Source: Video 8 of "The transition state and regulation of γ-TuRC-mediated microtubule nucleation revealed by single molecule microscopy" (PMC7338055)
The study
The authors use a cell-free, single-molecule TIRF microscopy assay with purified proteins, plus computer simulations, to study how microtubules are nucleated from the γ-tubulin ring complex (γ-TuRC, purified from Xenopus laevis egg extract) and how associated proteins affect this.

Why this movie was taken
It belongs to the part testing the protein XMAP215 together with γ-TuRC. There are no cells. γ-TuRC labelled with Alexa-568 and biotin (shown blue) is attached to a coverslip; a mix of 7 µM bovine brain tubulin (5% Cy5-labelled, shown green) and 10 nM fluorescent XMAP215 (Alexa-488 SNAP or GFP version, not specified for this movie; shown red) is then flowed in. Colours are pseudo-colours. Single panel; the three channels are taken one after another for each frame, at about 0.3 frames per second. The printed clock runs from 0 to 309 s, with 0 given as the start of the reaction. The caption gives a 10 µm scale bar, but none is visible in the first or last frame.

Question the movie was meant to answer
Where and when do the γ-TuRC, XMAP215 and tubulin signals appear relative to one another during the reaction, and does this change over time?

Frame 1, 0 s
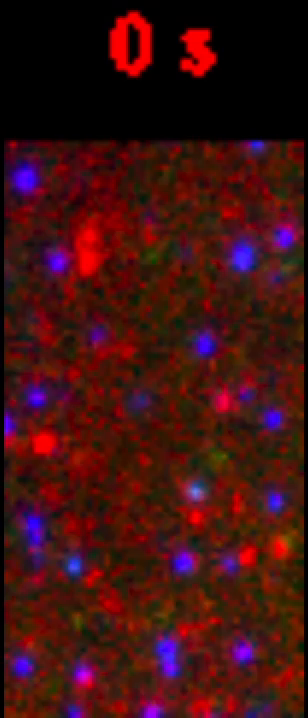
The system is a minimal microtubule nucleation reaction: γ-TuRC, XMAP215 and αβ-tubulin, with no cell around them. γ-TuRC is a ring of γ-tubulins that templates a new microtubule, capping its minus end while the plus end grows away. Other work shows that nucleation from the ring is slow, because several tubulins must assemble side by side on it before the lattice becomes stable. XMAP215 binds tubulin through its TOG domains, speeds plus-end growth and can interact with γ-tubulin through its C-terminal region. The experiment asks whether XMAP215 reaches γ-TuRC before a microtubule appears, and where it goes afterwards.

At the start, the template is in place but polymer is not. γ-TuRCs sit as scattered, separate puncta tethered to the glass, while tubulin gives only a diffuse haze with no filaments, as expected for mostly unassembled subunits. XMAP215 is already at the surface: some of its spots overlap γ-TuRC, several lie beside or away from any ring, and many γ-TuRCs show little of it. The overlaps could be early complexes, but chance landing or nonspecific sticking to the glass would look the same. A few γ-TuRCs also carry faint tubulin signal, too little to call a microtubule.

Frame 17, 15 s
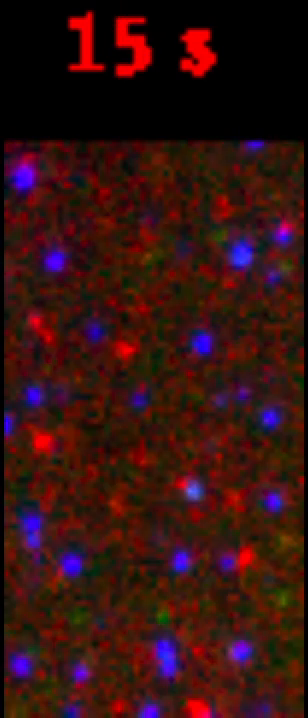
XMAP215 is exchanging at the surface within seconds, while the tethered γ-TuRCs stay put and have not yet produced a visible microtubule. One γ-TuRC near the bottom gains XMAP215 signal at about 6-9 s and loses most of it by 15 s. The large XMAP215 patch beside an upper γ-TuRC shrinks and then disappears, yet a few spots, including one touching a lower γ-TuRC, persist. Losses could be unbinding or bleaching, but new arrivals must be binding or landing. Spots away from any ring also come and go, so brief overlap does not yet prove a specific complex.

Tubulin remains a diffuse haze. One γ-TuRC keeps its faint tubulin signal without elongating, and another loses most of its own, so that signal did not mark a growing microtubule. The rings are probably still short of a stable tubulin assembly, although a very short polymer would look like a dot here.

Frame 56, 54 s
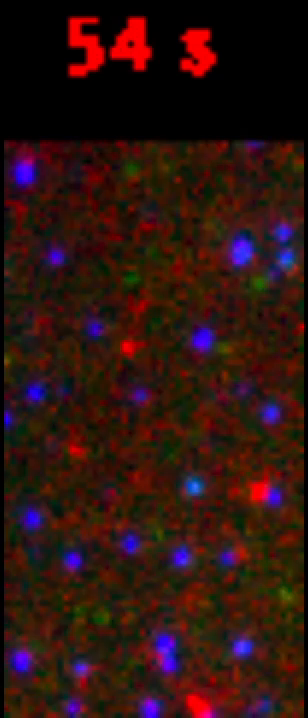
The rings remain in the lag before visible nucleation: after 54 s no γ-TuRC has produced a filament, while XMAP215 continues to come and go. The ring near the bottom that lost XMAP215 by 15 s regains it from 18 to 36 s, at times squarely on the ring, and by 39 s keeps only a weak spot just to one side of it. One γ-TuRC can therefore be visited repeatedly without polymer following. Other contacts are off-centre: XMAP215 beside one lower ring lasts until about 33 s and is mostly gone by 39 s, and XMAP215 next to a ring on the right appears at 45 s, disappears by 51 s and is back at 54 s. Proximity to XMAP215 is not yet enough to show a productive complex.

The central ring keeps its tubulin signal after neighbouring XMAP215 fades, but stays a dot. It could hold a small tubulin assembly or stuck tubulin.

The tethered population also changes slowly. By 30-33 s a γ-TuRC appears in the lower half and another at upper right, where a faint tubulin dot was already present. These are probably loose rings landing; one member of a lower-left pair disappears, through detachment or bleaching.

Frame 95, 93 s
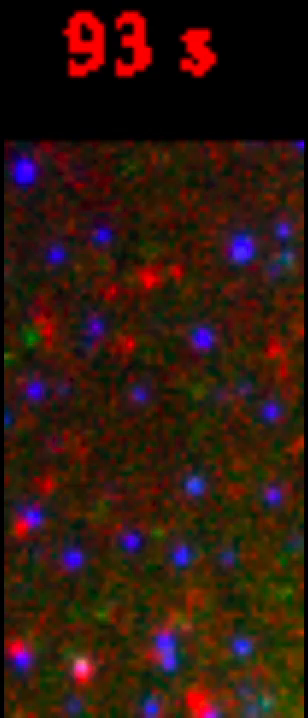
XMAP215 now stays on one γ-TuRC instead of only visiting it. The ring near the lower left that was visited earlier gains XMAP215 again at 60 s and this time keeps it through 93 s, essentially centred on the ring. Tubulin stays at background there until 90 s and is first detectable at 93 s, although weak tubulin beneath bright XMAP215 could be missed. That order, XMAP215 first and tubulin later, is what a pre-nucleation complex would give, but the tubulin is still a dot and could be tubulin carried by XMAP215's TOG domains or a very short polymer.

The opposite order occurs beside another ring on the left: a faint tubulin dot is there from about 69 s, and XMAP215 joins it at 90 s, just off the ring rather than on it. Most other contacts remain brief. The patch beside the right-hand ring is gone by 66 s, and a large upper ring carries XMAP215 only at about 78 s. A neighbouring lower-left ring holds XMAP215 at its edge from 78 s.

A γ-TuRC also appears near the top at 90 s, probably a ring landing. The tubulin haze that brightens on one side around 72-87 s is diffuse and passing, so probably not polymer. Visible elongation has not begun.

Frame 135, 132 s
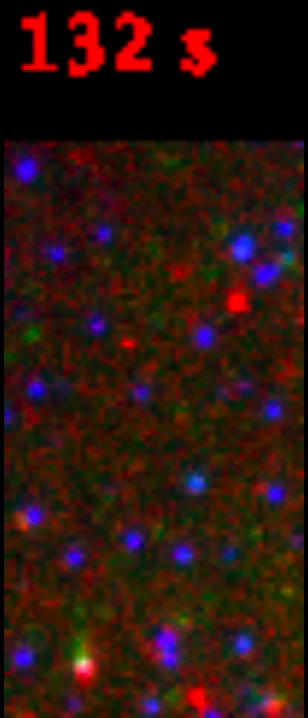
The first visible microtubule has nucleated, from the γ-TuRC that already held XMAP215. Its tubulin signal strengthens by 99 s, protrudes from one side by 105-111 s and forms a short filament by 120 s, with its base on the ring. This supports the earlier reading of a pre-nucleation complex: XMAP215 arrived some 50 s before clear elongation, and that wait probably includes building a stable tubulin assembly on the template.

XMAP215 stays mostly at the base, with no distinct spot following the outer end. Some may therefore remain with γ-TuRC at the minus end, although a faint tip population could be missed. The filament tilts at 120 s and looks shorter at 132 s; its free end may be swinging out of the thin TIRF layer, or shrinking.

XMAP215 alone does not guarantee this outcome. The neighbouring ring loses its XMAP215 by 99 s without polymer, and beside the left ring XMAP215 persists for the whole interval with tubulin intermittently in the same spot, yet nothing elongates. That spot lies off its ring, so it could be a stuck XMAP215-tubulin cluster rather than a template at work. A new γ-TuRC lands at upper right by 132 s, near an XMAP215 spot that arrived by about 114-120 s.

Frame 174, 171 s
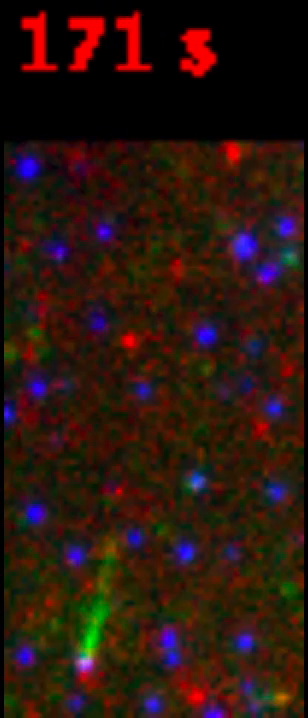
The γ-TuRC-born microtubule is growing while pivoting on its tethered minus end. It leans left at 138 s and again at 150 s, then swings upright and slightly right by 153-171 s, with its base always on the same ring. Its sudden long profile at 138 s is too large a gain to be six seconds of growth, so the short 132 s filament was mostly tilted out of the TIRF layer rather than shrinking. By 168-171 s it reaches its longest visible extent, probably through plus-end growth, though tilt and the field edge at 138 s prevent a reliable rate.

XMAP215 at the base is no longer steady. It sits on the ring at 138, 144, 153 and 159-162 s, but drops at 141, 156 and 165-168 s, when what remains lies just beyond the ring on the side away from the filament. Weak XMAP215 lay there before nucleation too, so part of the base signal may be XMAP215 stuck to the glass. Patches on the shaft at 141-144 and 165 s show XMAP215 also meeting the polymer. Nothing at the outer end stands clearly above background, so plus-end binding is not yet shown.

XMAP215 beside the left ring is lost by 144 s, still without polymer. The central ring, long carrying tubulin, gains XMAP215 only briefly at 153 s and remains a dot.

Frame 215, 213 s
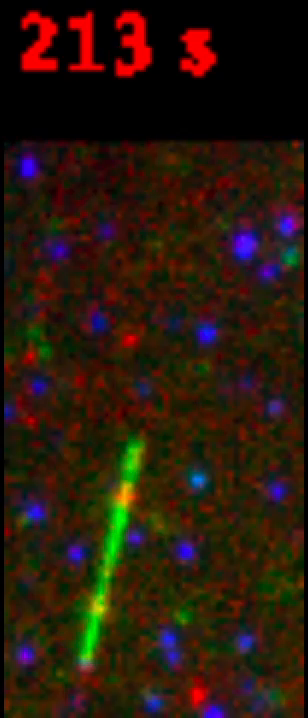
The microtubule is now elongating at its free plus end, with XMAP215 associated with that end for much of the interval. The filament gains about 70% in length from 177 to 213 s, while its minus end stays on the same γ-TuRC. It swings less and shows more evenly along its length, so most of this gain is real growth.

XMAP215 sits clearly at the advancing tip at 177-183 s, the first secure plus-end signal, fits XMAP215's known role in adding tubulin there, fades by 186-189 s, and is strong again from 192 to 210 s. From about 204 s a second, strong patch separates from the tip and stays at the distance from the ring where the end was at about 195 s. Some XMAP215 was therefore probably left on the lattice while other molecules moved on with the end. At 213 s the tip itself is bare or nearly so, and a weaker patch appears nearer the base. XMAP215 at the base comes and goes; at several times it lies just beyond the ring rather than on it, so it is not secure evidence for binding at the minus end.

Two other rings gain XMAP215 briefly, one of the lower pair at 198 s and the central one at 204 s, and XMAP215 rejoins the tubulin dot beside the left ring from 183 to 198 s. None grows a filament.

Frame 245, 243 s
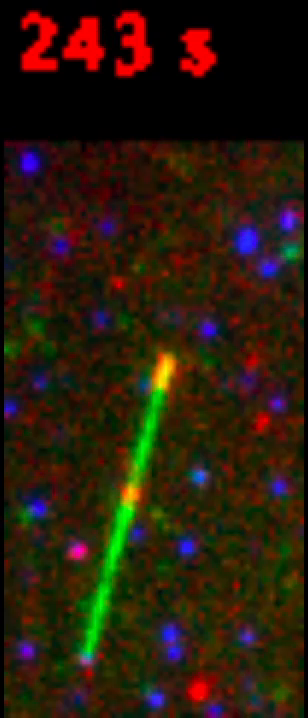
The microtubule keeps elongating from its free plus end, while γ-TuRC still marks its anchored minus end. It gains nearly two fifths in length by 243 s. The mid-shaft XMAP215 patch serves as a landmark: its distance from the ring barely changes while the segment beyond it more than doubles, so new tubulin is being added at the far end. The patch also strengthens the idea that some XMAP215 was left on the lattice, although it dims at 237 s.

XMAP215 occupies the tip at 216 s, is not detected at 219-222 s, returns by 225 s and is strong through 237 s, is not evident at 240 s, and is strong again at 243 s. This suggests repeated binding at the plus end. The end advances only slightly around the 219-222 s gap and fast from 225 to 237 s, but one such pairing is not enough to tie growth rate to XMAP215, and weak XMAP215 under bright tubulin could be missed. Its sideways offset at 237 s probably reflects tip swinging between sequential channel exposures. XMAP215 on the shaft near the base comes and goes.

The tip reaches and passes a tethered γ-TuRC that was already there. Other rings gain XMAP215, one at 228-231 s, one at 234 s and one at 243 s, without visible polymer.

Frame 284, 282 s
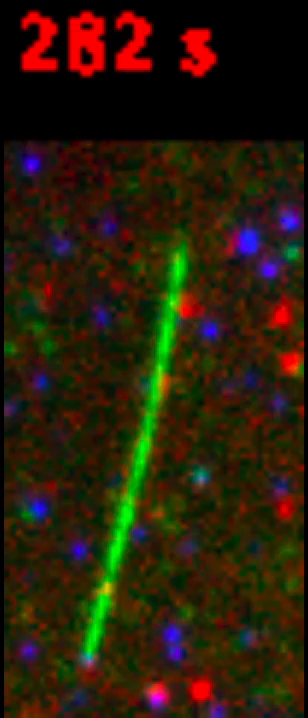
The microtubule keeps adding tubulin at its free plus end, while its minus end stays on the same γ-TuRC. It gains roughly another third in length over these 39 s, with no sign of catastrophe.

XMAP215 does not track the tip continuously. It is there from 243 to 258 s, absent at 261 s, and present again from 264 to 270 s. Then no tip signal is detected from 273 to 282 s, the longest gap so far, yet the end advances as fast as before. Elongation therefore does not need XMAP215 detectable at every moment, although unlabelled, bleached or weak molecules could be hidden. The XMAP215 left from about 267 s stays at its position along the filament while a bare segment extends beyond it. Another patch left just behind the tip by 249 s also persists. It lies next to a tethered γ-TuRC, but it swings sideways far more than objects fixed to the glass do, so it is probably held on the lattice. XMAP215 thus probably binds the plus end, is shed onto the lattice, and is replaced intermittently. The patches often sit beside the tubulin signal because the filament swings between channel exposures.

The old mid-shaft patch fades at 255-258 s, and XMAP215 at the base is weak by 282 s. A bottom ring carries XMAP215 by 279-282 s, but only this one microtubule has formed.

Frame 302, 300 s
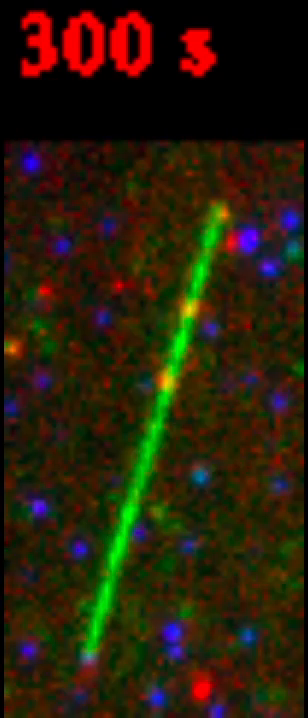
The microtubule is still growing from its free plus end, but more slowly: it gains about a tenth in length, most of it before 294 s, while its minus end stays on the same γ-TuRC. XMAP215 meets the tip intermittently: it is present at 285-288 s, not evident at 291 s, strong at 294 s and still present but weaker at 297-300 s, offset at 297 s because the tip is swinging between exposures. Growth thus slows although XMAP215 is at the end for most of the interval, so its presence alone does not set the rate; tilt of the far end could add to the apparent slowing.

The two XMAP215 patches left behind remain at nearly constant distances from the ring as the lattice beyond them lengthens. They swing sideways together, the one farther from the ring moving more, as two points on one pivoting rod would, while neighbouring tethered γ-TuRCs stay still. This makes binding to the lattice much more likely than attachment to the glass.

XMAP215 flares on the base ring at 294 s and has largely faded by 297 s, so it probably rebinds near the minus end too. The bottom ring loses its XMAP215 by 294 s, and the large upper ring keeps some at its edge; neither makes polymer.

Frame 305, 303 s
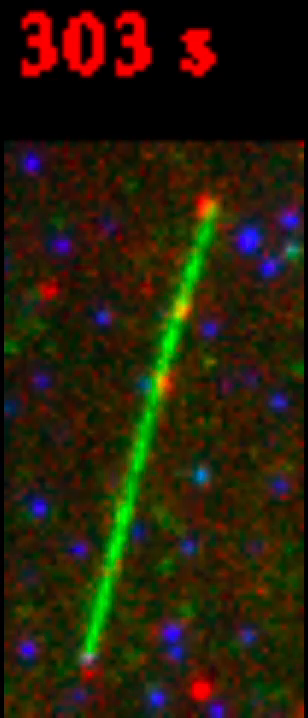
XMAP215 has returned strongly to the plus end, continuing its intermittent binding there: the tip signal was weaker at 300 s and is now one of the brightest on the microtubule. The polymer's length barely changes over these three seconds, so this step cannot show whether the new XMAP215 speeds tubulin addition. There is no sign of catastrophe, and the minus end stays on its γ-TuRC.

The two lattice-bound patches keep their distances from the ring as the filament pivots slightly, further support for retention on the lattice. Their offset is to one side of the filament while the tip's is to the other. A rigid pivot alone would not do that, so the free end is probably also bending between channel exposures.

The XMAP215 that strengthens near the base lies just beyond the ring, where weak XMAP215 already sat before any polymer formed. It may be XMAP215 on the glass beside the ring rather than rebinding at the minus end. The large upper ring loses its edge XMAP215, another contact that ends without polymer, while an XMAP215 spot between two bottom rings persists, possibly stuck to the glass.

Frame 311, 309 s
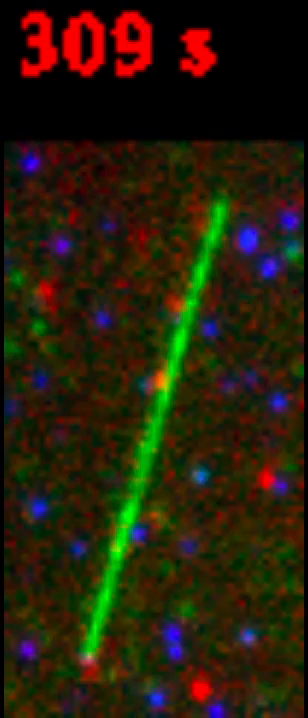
The microtubule ends the recording intact and still anchored by its γ-TuRC, but its growth has slowed. Its gain over six seconds is only about 2%, and the end now advances at well under half its pace before 285 s. XMAP215 is strong at the plus end at 306 s, during this slow phase, but only a faint smear remains beside it at 309 s, so most has probably unbound or bleached. The slowing may be a real pause, or the far end may be tilting away from the glass; no shortening is seen.

The two lattice patches keep their distances from the ring. XMAP215 lies to one side of the filament at 306 s and to the other at 309 s as the filament swings back, with larger offsets farther from the base, as pivoting between channel exposures predicts. Weak XMAP215 near the base at 309 s lies mostly just beyond the ring.

XMAP215 newly lands beside a right-hand ring by 306 s and stays without polymer. Overall, only one ring here made a visible microtubule: XMAP215 joined it before clear polymer appeared, then was seen at its base, intermittently at its plus end and along its lattice. A single event cannot establish that this order is required.

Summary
Tethered γ-TuRC templates a microtubule and holds its minus end, leaving the plus end free to add tubulin. XMAP215, whose human counterpart strongly promotes nucleation from γ-TuRC and speeds plus-end growth (PMC7280788), exchanges among the rings, mostly within seconds. For about 100 s there was no visible filament. One lower-left ring was visited by XMAP215 at 6-9 and 18-36 s and held it steadily from 60 s. Tubulin became detectable there at 93 s, protruded by 105-111 s and formed a short filament by 120 s. The delay probably reflects slow assembly of a stable tubulin nucleus on the ring.

From 132 to 171 s the filament pivoted and tilted in and out of view, so its length was unreliable. From 177 s it elongated from its free end, slowing after about 285 s, without visible catastrophe, while the minus end stayed on its ring. XMAP215 came and went at the base and plus end, and patches remained along the lattice. No other ring made a visible microtubule. In the study's companion movie at the same tubulin concentration, adding 20 nM XMAP215 turns a handful of microtubules into a dense field.

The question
The movie answers this partly. On the productive ring, lasting XMAP215 joined γ-TuRC first (60 s), then tubulin became visible (93 s), then polymer (105-120 s). With 5% labelled tubulin, a few earlier subunits could be missed. XMAP215 then stayed mainly at the base until about 138 s and fluctuated afterwards. It was clear at the plus end at 177-183, 192-210, 216, 225-237, 243-258, 264-270, 285-288 and 294-306 s. Later base signal often lay just beyond the ring, where weak XMAP215 sat before nucleation, so only brief returns such as 174 and 294 s are good evidence for XMAP215 at the minus end.

The location therefore changes from γ-TuRC alone to base, tip and lattice. This is one event. Many XMAP215 contacts led nowhere, and sequential channels blur tip assignments.

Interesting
1. XMAP215 patches remained on the lattice while the plus end outgrew them (one from about 200 to 255 s, two others to the end). Two of them swung together like points on one rod, so lattice binding is fairly certain; its cause is not. They may be clusters shed from the tip, or may mark lattice defects. The yeast relative Stu2 binds lattice strongly when its TOG domains are empty of tubulin (PMC5999394), which could explain retention. Simultaneous two-colour imaging, photobleaching steps and lattice-binding mutants would test this.

2. Tip XMAP215 and growth did not match step by step. The end advanced at full speed while no tip XMAP215 was detected (273-282 s) and slowed while it was present (294-306 s). Growth may outlast XMAP215 binding, unlabelled or weak molecules may be hidden, or tilt may mimic slowing. I am moderately sure of the gaps, unsure of their meaning. Faster imaging with known labelling efficiency could relate occupancy to growth rate, with XMAP215 washout as a check.

3. Several tubulin dots never elongated, notably on the central ring and beside a left-hand ring, where XMAP215 and tubulin shared a spot for about 50 s (90-141 s). These could be stalled partial nuclei, inactive rings or stuck tubulin. I have low confidence in any of these. Counting tubulins by bleaching steps, testing colocalisation without γ-TuRC, and adding GMPCPP-tubulin, which favours stable assembly, could separate them.

